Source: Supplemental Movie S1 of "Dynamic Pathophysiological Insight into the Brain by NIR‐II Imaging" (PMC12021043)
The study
The authors make a near-infrared fluorescent probe, 4T-BSA, by assembling a small organic dye (4T) with bovine serum albumin. They inject it into living, anaesthetised mice and use it to image blood vessels, mainly those of the brain, through intact skin and bone.

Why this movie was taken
It belongs to the characterisation of the probe in the blood before the brain imaging. The supplement describes it as video-rate imaging of the major artery of the hind limb (femoral artery) during the first 2 minutes after injection. The probe is given through the tail vein, with camera acquisition synchronised to the injection. The study's imaging mice are C57BL/6. Single greyscale panel: brightness is probe fluorescence, collected in the NIR-IIa window (generally 1350 nm long-pass, 808 nm excitation). There is no printed clock or scale bar, and the exact frame interval is not stated. The main text cites the same movie when discussing much later times, but the supplement's description is followed here.

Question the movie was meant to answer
How does the probe's signal in the hind limb and its vessels change over time after injection?

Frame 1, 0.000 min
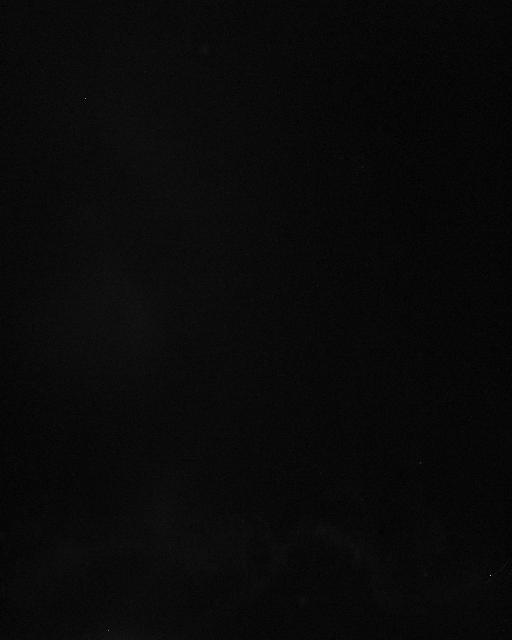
The hind limb has not yet visibly received the probe: even after 13-fold brightening, no vessel stands out from the tissue. The femoral artery carries blood from the iliac artery into the thigh. Its branches feed capillaries in muscle and skin, and the femoral vein, running alongside it, returns that blood toward the heart.

Probe injected into the tail vein cannot take a direct route to the leg artery. It must travel up the vena cava, through the right heart, lungs and left heart, then down the aorta. In an anaesthetised mouse this usually takes only seconds, so the artery should fill before the muscle and the veins. Albumin is too large to cross continuous muscle capillary walls quickly, so 4T-BSA should at first report plasma: its arrival, its mixing through the blood volume, and the blood content of each tissue. Slow leakage and clearance should matter less within two minutes.

The patchy haze over the body and the faint curved outlines follow no recognisable vascular tree. They are probably weak tissue autofluorescence or scattered excitation light, although a trace of early probe cannot be excluded from one frame. This near-dark state is the baseline for judging the probe's arrival.

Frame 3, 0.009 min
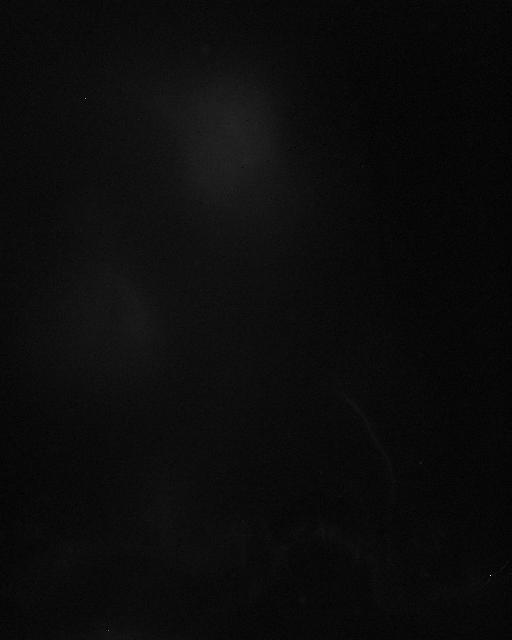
The first arterial pass of 4T-BSA is now reaching the hind limb. A thin, gently curved vessel begins to fill at its trunkward end and lights up toward the foot, while the surrounding muscle stays dark and no companion vein appears. That order and direction fit the femoral artery or its saphenous continuation.

A deep trunk region has already begun to glow and brightens steeply, and a second, curve-edged region brightens less. Both are blurred, as expected for light scattered by overlying tissue. The brighter one is probably a well-perfused organ, with a kidney a good candidate, because kidneys receive a large share of cardiac output. The second lies on the pelvic midline, so it could be another perfused organ, or probe still travelling from the tail up the veins that lead to the vena cava. Neither identity can be confirmed here.

About half a second is short for the whole tail-vein-to-leg route, so the probe was probably already in transit at the first frame. The curved outlines below barely change, supporting a non-vascular background.

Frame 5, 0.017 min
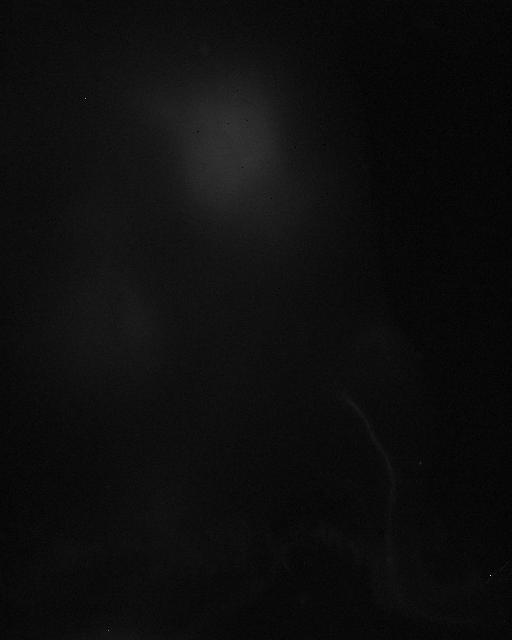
The arterial front of 4T-BSA has run down the leg in about half a second. The vessel that was filled only in its upper part is now continuous to a bend near the far end of the limb, probably the ankle, with fainter signal beyond. Filling away from the trunk at this speed, with no companion vein visible, strengthens the reading of a femoral–saphenous artery driven by cardiac output.

The leg's capillary beds are only starting to receive probe. A faint patch has appeared beside the artery's upper end, perhaps knee or thigh tissue fed by an early branch, while most muscle remains dark.

The brighter trunk organ keeps gaining signal, as expected while plasma rich in probe enters a highly perfused bed; a kidney remains plausible. The pelvic-midline region instead peaks midway and then slips back. That is how a load of probe passing along the veins from the tail would look, although gut or body-wall movement could also do it.

The earlier note called all the lower outlines non-vascular, but the one at the bend now brightens in continuity with the artery, so at least that part belongs to perfused limb.

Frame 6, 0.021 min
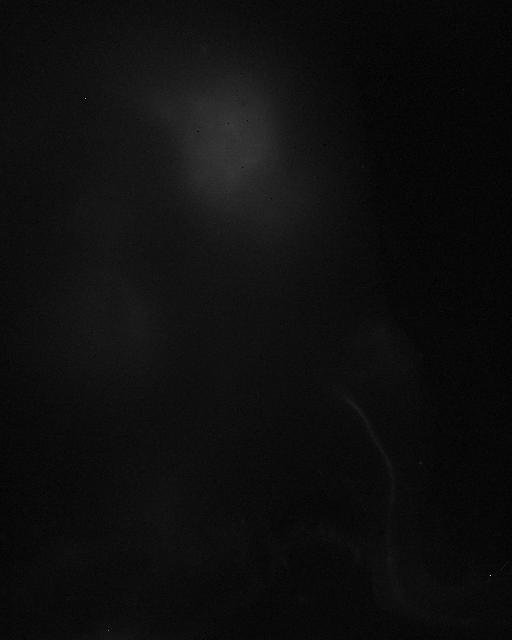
Probe-rich plasma is still moving from the leg artery into the beds it feeds, though only about a quarter of a second has passed and the changes are small. The artery keeps its brightness and can be followed a little more clearly past the bend toward the foot. The patch beside its upper end gains signal and a clearer outline, consistent with early filling of small vessels in the knee or thigh region. There is still no companion vein, so visible venous return has not begun.

In the trunk, the brighter organ's core is no longer rising steeply, while fainter tissue on its flanks becomes more distinct and its edge changes shape. Neighbouring tissue may be filling later than the core, but a breath could also shift the organ under the scattering body wall. A kidney remains possible, though these flanks suggest the glow may include more than one organ. The second region changes little.

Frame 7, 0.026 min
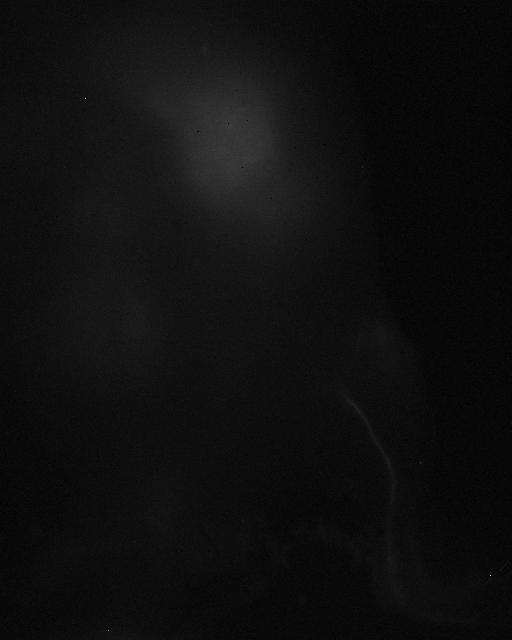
The leg is still in its arterial phase, and its tissue is filling steadily. In about a quarter of a second the knee or thigh patch gains roughly a quarter more signal above the dark level, continuing the climb it began when it first appeared. 4T-BSA stays continuous along the artery, which also strengthens somewhat toward the ankle, so the incoming plasma is probably still getting richer in probe. No companion vein appears, so probe that has entered the leg's small vessels has not visibly returned.

In the trunk, the bright organ holds its position while the tissue around it glows slightly more, especially along the headward flank, softening the organ's border. Neighbouring beds are probably still taking up probe-carrying blood after the core's steep rise, although light scattered from the core could add to this halo. With the organ barely moving, breathing is a less likely explanation for this small gain. The second trunk region shows no clear change.

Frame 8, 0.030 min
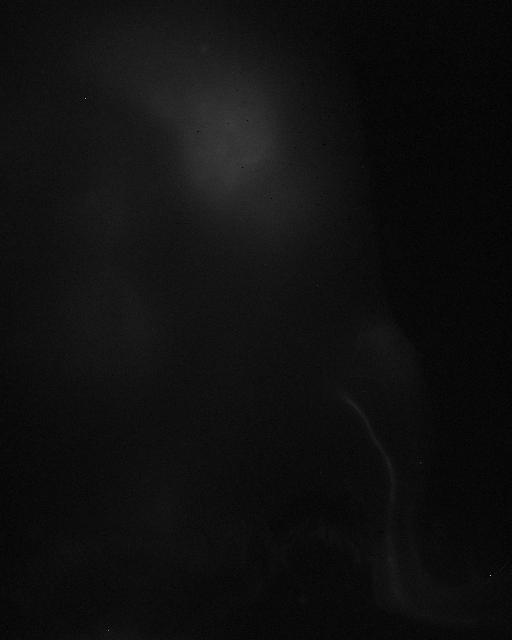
4T-BSA is probably starting to pass from the leg's artery into the small vessels of the lower leg. Both sides of the ankle bend now show faintly, and the knee or thigh patch has a clearer rounded edge, while the artery stays about as bright as before. A very faint second line has appeared along the shin, roughly parallel to the artery and curving with it toward the foot. It could be the perfused skin margin of the leg or a first trace of a companion vein. Because it emerges together with the ankle outlines and shows no direction of filling, I favour the margin and would not yet call this venous return.

In the trunk, the bright organ's core has stopped gaining and may be slightly dimmer, while the tissue around it, especially headward and toward the midline, glows a little more. The first probe-rich plasma is probably spreading into slower-filling beds, though a small breathing shift could also blur the border.

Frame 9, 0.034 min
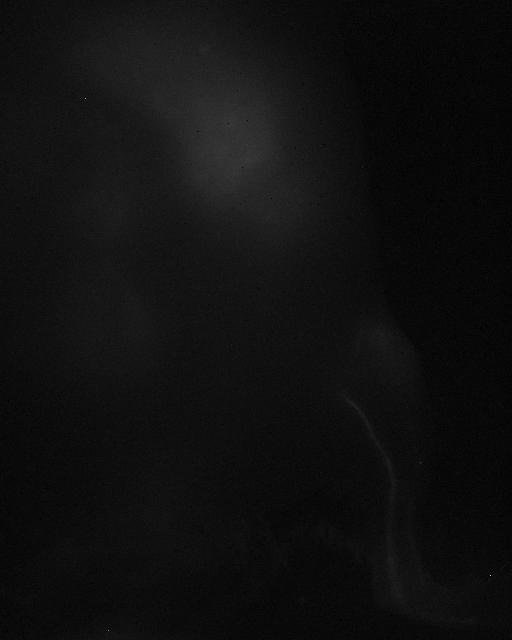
The first arterial pulse of 4T-BSA is probably evening out through the trunk: the bright organ's core no longer gains, while tissue on its headward, midline side brightens slightly, making the border between them less distinct. A fast-perfused bed such as kidney would peak early as its rich plasma is replaced by more mixed blood. Slower beds would still be filling; liver is one candidate for the headward tissue, since most of its blood arrives late, through the gut and portal vein. The core stays in place, so breathing is a weaker explanation, but scattered light could still contribute.

The leg changes little. The artery remains continuous past the ankle into the foot without clear gain, and the rounded knee or thigh patch persists, as expected with ongoing inflow. The faint line along the shin also persists, so it is real, but its even course shows no filling direction. It could still be the limb margin or a vein, and venous return remains unproven.

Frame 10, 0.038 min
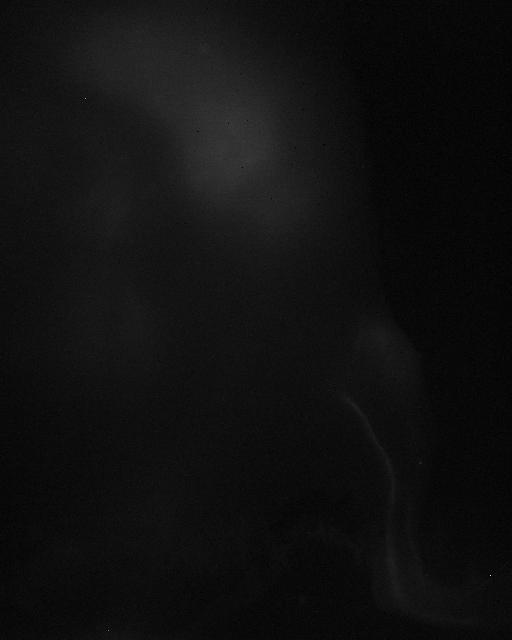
4T-BSA is still spreading through the trunk's blood-filled tissues, and the contrast between early and late beds keeps shrinking. The bright organ's core gains no signal and looks slightly flatter, while tissue headward of it and on its tailward flank now glows at closer to the core's level. An early-filling bed would level off like this as the first probe-rich plasma gives way to more mixed blood, while slower beds fill. A kidney beside liver or gut would fit, but scattered light hides the boundaries. The core's tailward border also looks slightly altered, so a small breathing movement may contribute. The second trunk region shows no clear gain.

The leg remains in steady arterial inflow: the artery stays continuous past the ankle into the foot without brightening, and the knee or thigh patch persists. The faint line along the shin also remains, still without a filling direction, so it does not yet demonstrate venous return.

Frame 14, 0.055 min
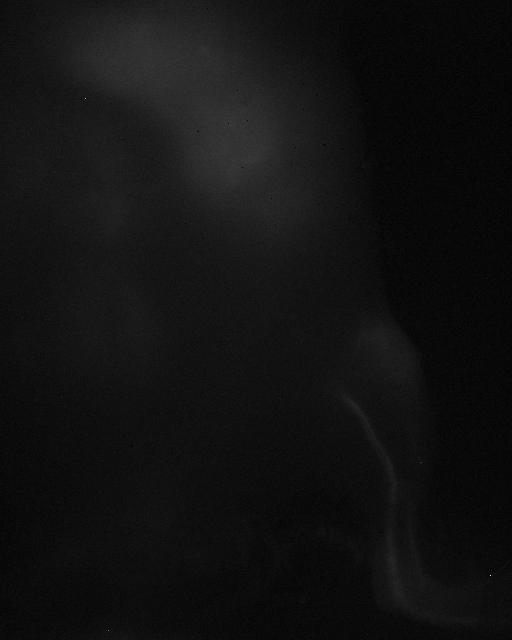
4T-BSA is probably starting to return from the leg in the vein beside the artery. Over about one second the leg vessel widens on its trunkward side as a second strand fills right alongside the first, reaching about half the artery's brightness. Light from newly filled tissue would spread to both sides, so a companion vein filling after the capillaries explains this better. It brightens along its length at about the same time, so no flow direction can be read.

The leg's small vessels fill at the same time: the knee or thigh patch gains signal and a clearer rounded margin, and the ankle and near part of the foot glow more evenly. Plasma filling capillaries and skin vessels explains this better than leakage, because albumin crosses most capillary walls far more slowly. The separate faint shin line persists.

In the trunk, the headward tissue gains until it nearly matches the early bright organ, whose core rises briefly and falls back. This supports a later-filling bed, with liver still a candidate. The organ's outline shifts only slightly, so breathing may contribute but cannot easily explain the steady headward gain.

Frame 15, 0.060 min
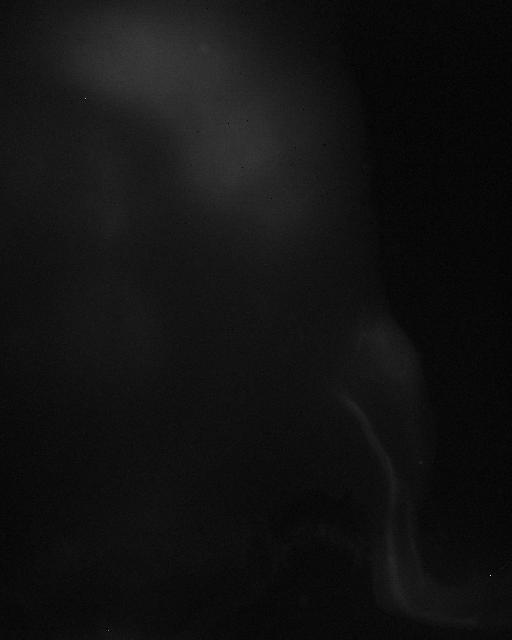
The anaesthetised mouse has probably taken a breath. Over about a quarter of a second, the lower border of the headward tissue and that of the early bright organ both move slightly tailward, while the leg stays still. In mammals, the contracting diaphragm pushes liver and kidneys tailward, so a shared shift fits breathing better than new filling, which need not move both borders the same way. Some of the local brightness change is therefore displaced tissue rather than added 4T-BSA. The displacement is small and blurred by the body wall, so a contribution from continued filling cannot be excluded. The two beds remain similar in brightness, as expected if probe is still mixing through the blood.

The leg shows no clear change: the artery with its newly filled companion strand, the knee or thigh patch and the glow around the ankle all persist. The strand's late arrival makes venous return likely, although its flow direction is not visible.

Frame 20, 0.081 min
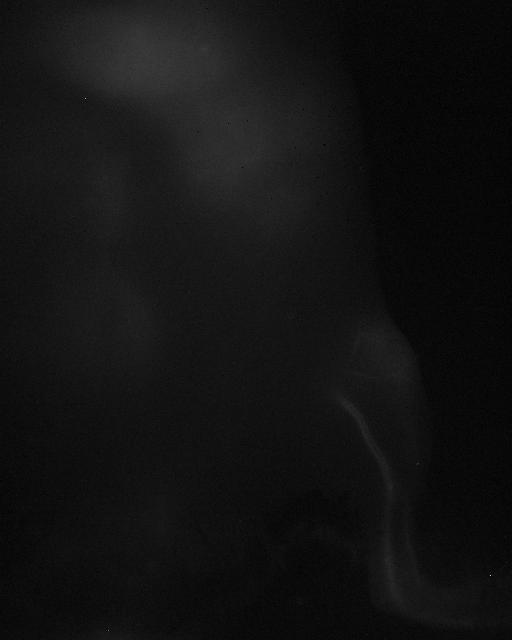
The leg's companion vein is now carrying at least as much signal as its artery. Over about 1.3 seconds the strand on the artery's trunkward side doubles in brightness and overtakes it, while the artery itself weakens a little. Its half-filling time, about three seconds behind the artery's, would be the transit through the leg's capillary beds. Fine vessel-like lines also outline the knee patch, probably joint or skin branches.

The first probe-rich pulse is passing out of the fast-filling beds. The early bright organ dims, while the tissue headward of it stays strong and is now clearly the brighter. A falling arterial supply and an early bed that declines with it fit first-pass washout from a kidney-like organ.

A glow on the pelvic midline flares within a second, together with the lower belly and tail base, and then begins to fade. Its position and spread suggest another load of 4T-BSA coming up the veins from the tail, although gut movement is possible. At the end the leg slides slightly toward the midline.

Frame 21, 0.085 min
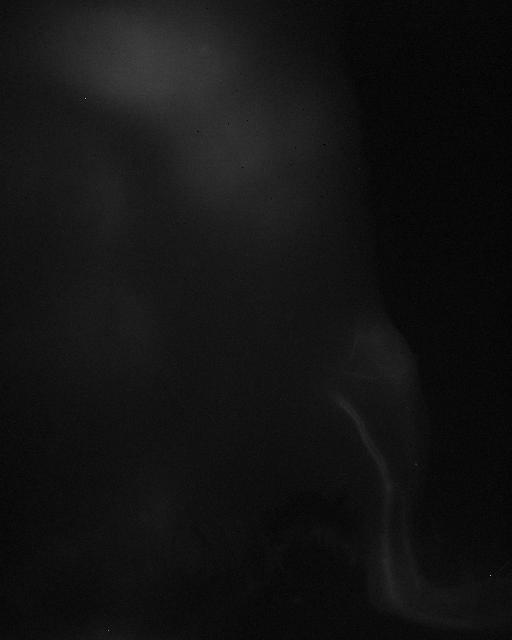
The anaesthetised mouse has probably taken another breath. Over about a quarter of a second, the lower border of the headward tissue and the body of the early bright organ both move slightly tailward, reversing the headward easing seen before. A descending diaphragm would push upper abdominal organs this way. The leg also moves, but it slides slightly further toward the midline, across the direction of the breath, so this looks like a separate small adjustment of the limb.

The headward tissue remains brighter than the early organ despite this displacement. Their changed ranking therefore does not depend on one breathing position, which supports first-pass washout from the early bed.

The glow on the pelvic midline keeps fading, as it would if a load of 4T-BSA had passed through on its way up the veins toward the heart. In the leg, probe still marks the artery, its brighter companion strand, the fine vessels around the knee and the shin line, and none clearly changes in brightness.

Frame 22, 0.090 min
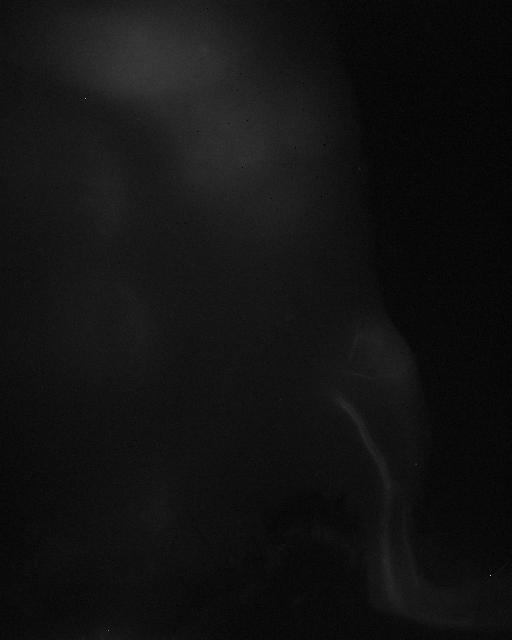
The anaesthetised mouse is probably breathing out, so the upper abdominal organs are sliding back from the position they took with the last breath. Over about a quarter of a second, the lower borders of the headward tissue and the early bright organ both ease headward, while the leg stays still. A relaxing diaphragm would carry liver and kidneys this way, and the reversal strengthens the breathing explanation.

The headward tissue remains the brighter of the two, so 4T-BSA's changed distribution persists through both phases of the breath. The midline streak looks slightly more distinct, but its signal does not rise, so this need not mean more probe. The pelvic-midline glow has nearly settled after its flare.

In the leg, the artery, the companion strand beside it, the fine knee vessels and the shin line show no clear change. Inflow and probable venous return continue, still without a visible flow direction in the vein.

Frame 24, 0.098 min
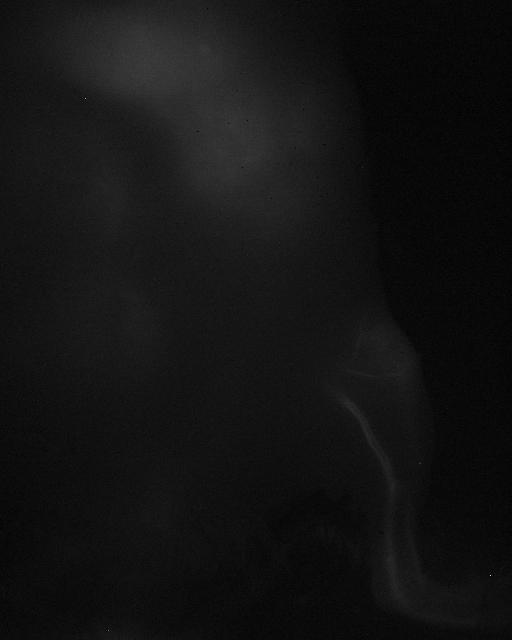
A second pulse of 4T-BSA is probably reaching the early bright organ. Over about half a second its core brightens clearly and its lower margin sharpens, while the flank, belly and knee gain a little as well; the headward tissue is still brighter. A rise that is strongest in the bed that filled first and spreads weakly through the trunk fits new probe-rich arterial blood better than one organ moving closer to the skin. It also follows, by about one and a half seconds, the flare on the pelvic midline, as expected if that flare was a further load of probe on its way from the tail vein to the heart. The earlier dimming was then the gap between two pulses. The leg artery has not yet clearly brightened.

In the second half, the knee, artery and ankle shift slightly together away from the midline, undoing most of the limb's earlier movement. The transverse vessel at the knee looks clearer, perhaps because the leg has rolled slightly or because it is filling.

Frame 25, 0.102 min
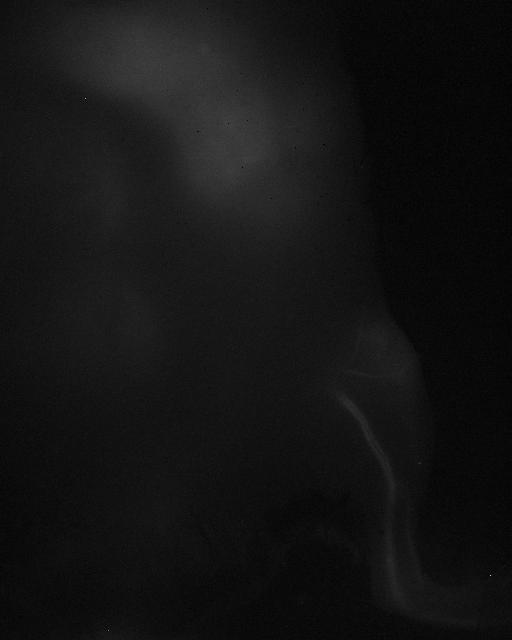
The second pulse of 4T-BSA is now reaching the leg as well as the early bright organ. Over about a quarter of a second the organ's core keeps climbing and becomes at least as bright as the headward tissue, and its tailward margin stands out more sharply. The flank, belly and knee also gain. In the leg, the arterial strand begins to brighten while the companion vein beside it stays level, as expected when new probe arrives by artery and has not yet crossed the capillaries. The leg change is small and close to the noise, but together with the body-wide gain it makes a fresh arterial wave likelier than a shift of one organ toward the skin.

The headward tissue gains only slightly, which again suits a bed that fills more slowly. The returned ranking of the two organs does not contradict first-pass washout; it shows the early bed responding to each pulse.

The leg has almost stopped moving. The transverse knee vessel and the shin line persist.

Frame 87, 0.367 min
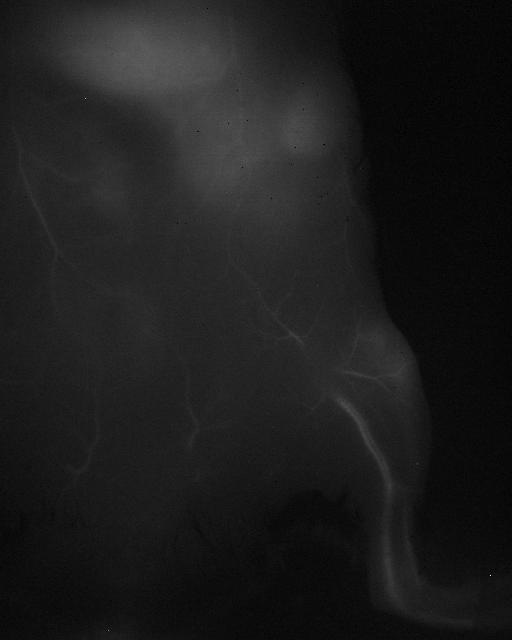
4T-BSA has moved beyond the main leg vessels and now marks much of the body's blood. The trunk beds first gain in further steps over about four seconds, led again by the early organ, and then climb slowly. Fine branching vessels emerge gradually across the abdomen, groin and thigh, and the haze between them rises. Their sharp outlines suggest they lie near the skin, perhaps epigastric and other body-wall vessels. They fill well after the leg's main vein, so some are probably slow skin veins, but no filling direction is visible and arteries cannot be excluded.

The paired leg vessels are brighter than before, and the companion vein gains more than the artery. Probe supply has therefore outlasted the first pass, through later-arriving dose and recirculation. The knee branches and the shin line also gain.

The headward tissue is now clearly brightest throughout the breath, as expected for a blood-rich liver that fills late and keeps its large blood volume. A compact flank organ, perhaps spleen, kidney or gut, has also appeared.

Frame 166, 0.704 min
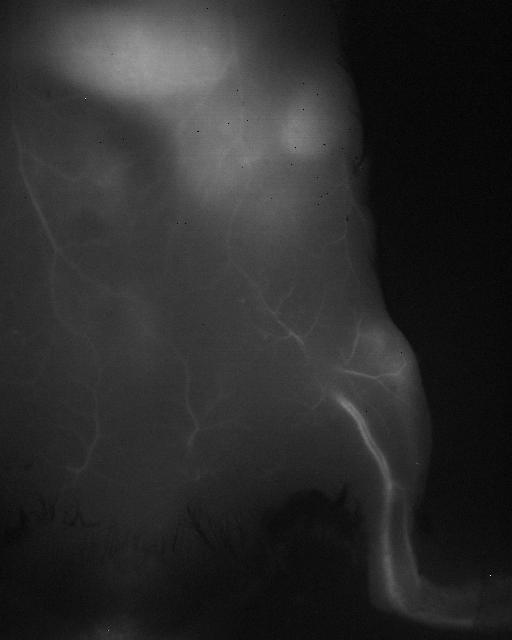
A fresh surge of 4T-BSA passes through the circulation in the middle of this interval. At about 0.53 to 0.55 min the pelvic midline and tail base brighten; at about 0.56 min the early central organ and the leg artery rise steeply; the knee, ankle and flank follow within about one and a half seconds, and the liver-like organ and the leg's companion vein later still. The vein lags the artery by about three seconds, as it did on first filling. A change in camera sensitivity would lift everything at once, so this is probably more injected probe, released from the syringe or washed out of the tail vein.

Over the whole 20 seconds the leg vessels, liver-like organ, flank organ, knee and belly all gain by about the same factor, near 1.7. That points to a higher probe level in the shared blood rather than to uptake by one organ.

The body-wall and groin vessels become more continuous and join into a network with sharp outlines, so much probe remains inside vessels, although some leakage could hide in the haze. The narrow shin line lies just inside the limb edge. It fills a little after the ankle artery and before the companion vein, so its identity stays open.

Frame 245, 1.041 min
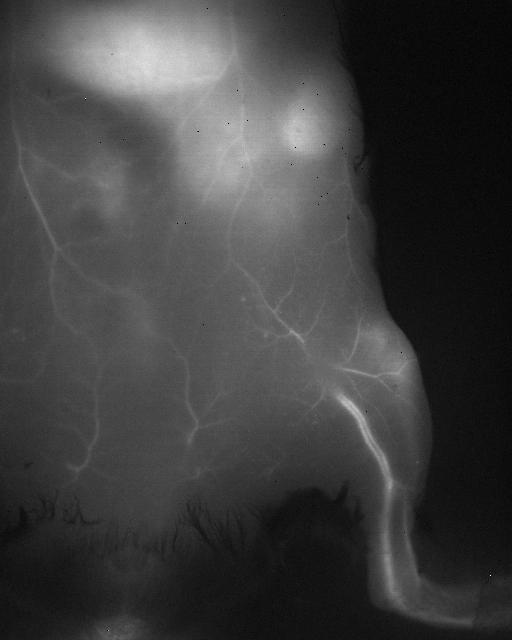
The blood's content of 4T-BSA is still rising throughout the body, and the superficial circulation now shows as a connected network. Over about 20 seconds the probable liver, central abdomen, flank organ, knee, ankle and general haze all gain by a similar factor, about 1.5 to 1.6, with no single organ clearly pulling ahead. Shared growth like this fits continued delivery from the tail into a common plasma pool better than a plateau with some tissues catching up. The branching vessel over the abdomen is now continuous with the groin branches. Its course suggests superficial epigastric vessels, which in mice link groin and chest, although artery and vein remain unresolved.

The crisp branches show that much of the probe remains in vessels; the haze probably reflects unresolved small vessels and scattered light, but it could include leakage.

The upper leg vessel stays clearly double, artery and companion vein side by side. The vein filled about three seconds after the artery, which supports venous return even though no direction of flow can be seen. The narrow shin line persists as a separate vessel.

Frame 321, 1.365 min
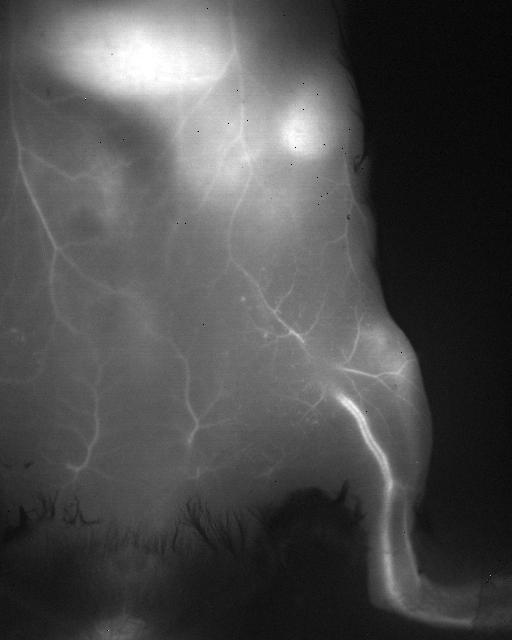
4T-BSA is still building up in the blood, but more slowly. Over about 20 seconds the leg artery, probable liver, compact flank organ, knee, belly and the haze between vessels all gain by a similar factor, about 1.2 to 1.3, throughout the breathing cycle. The artery and the haze beside it rise together, so nothing here points to probe leaking out faster than it arrives or to one organ taking it up selectively. The liver's centre now reaches the camera's ceiling, so its true rise is underestimated there.

The vascular map is largely established: the same epigastric, groin and knee branches persist, with fine twigs and small spots near the groin becoming clearer. Small skin vessels may still be filling, or the higher plasma level may simply be making them visible. Vessel edges remain sharp, so much of the probe stays in blood, although slow leakage or liver uptake too small to separate from blood content cannot be excluded.

The paired artery and companion vein of the upper leg and the separate shin line persist.

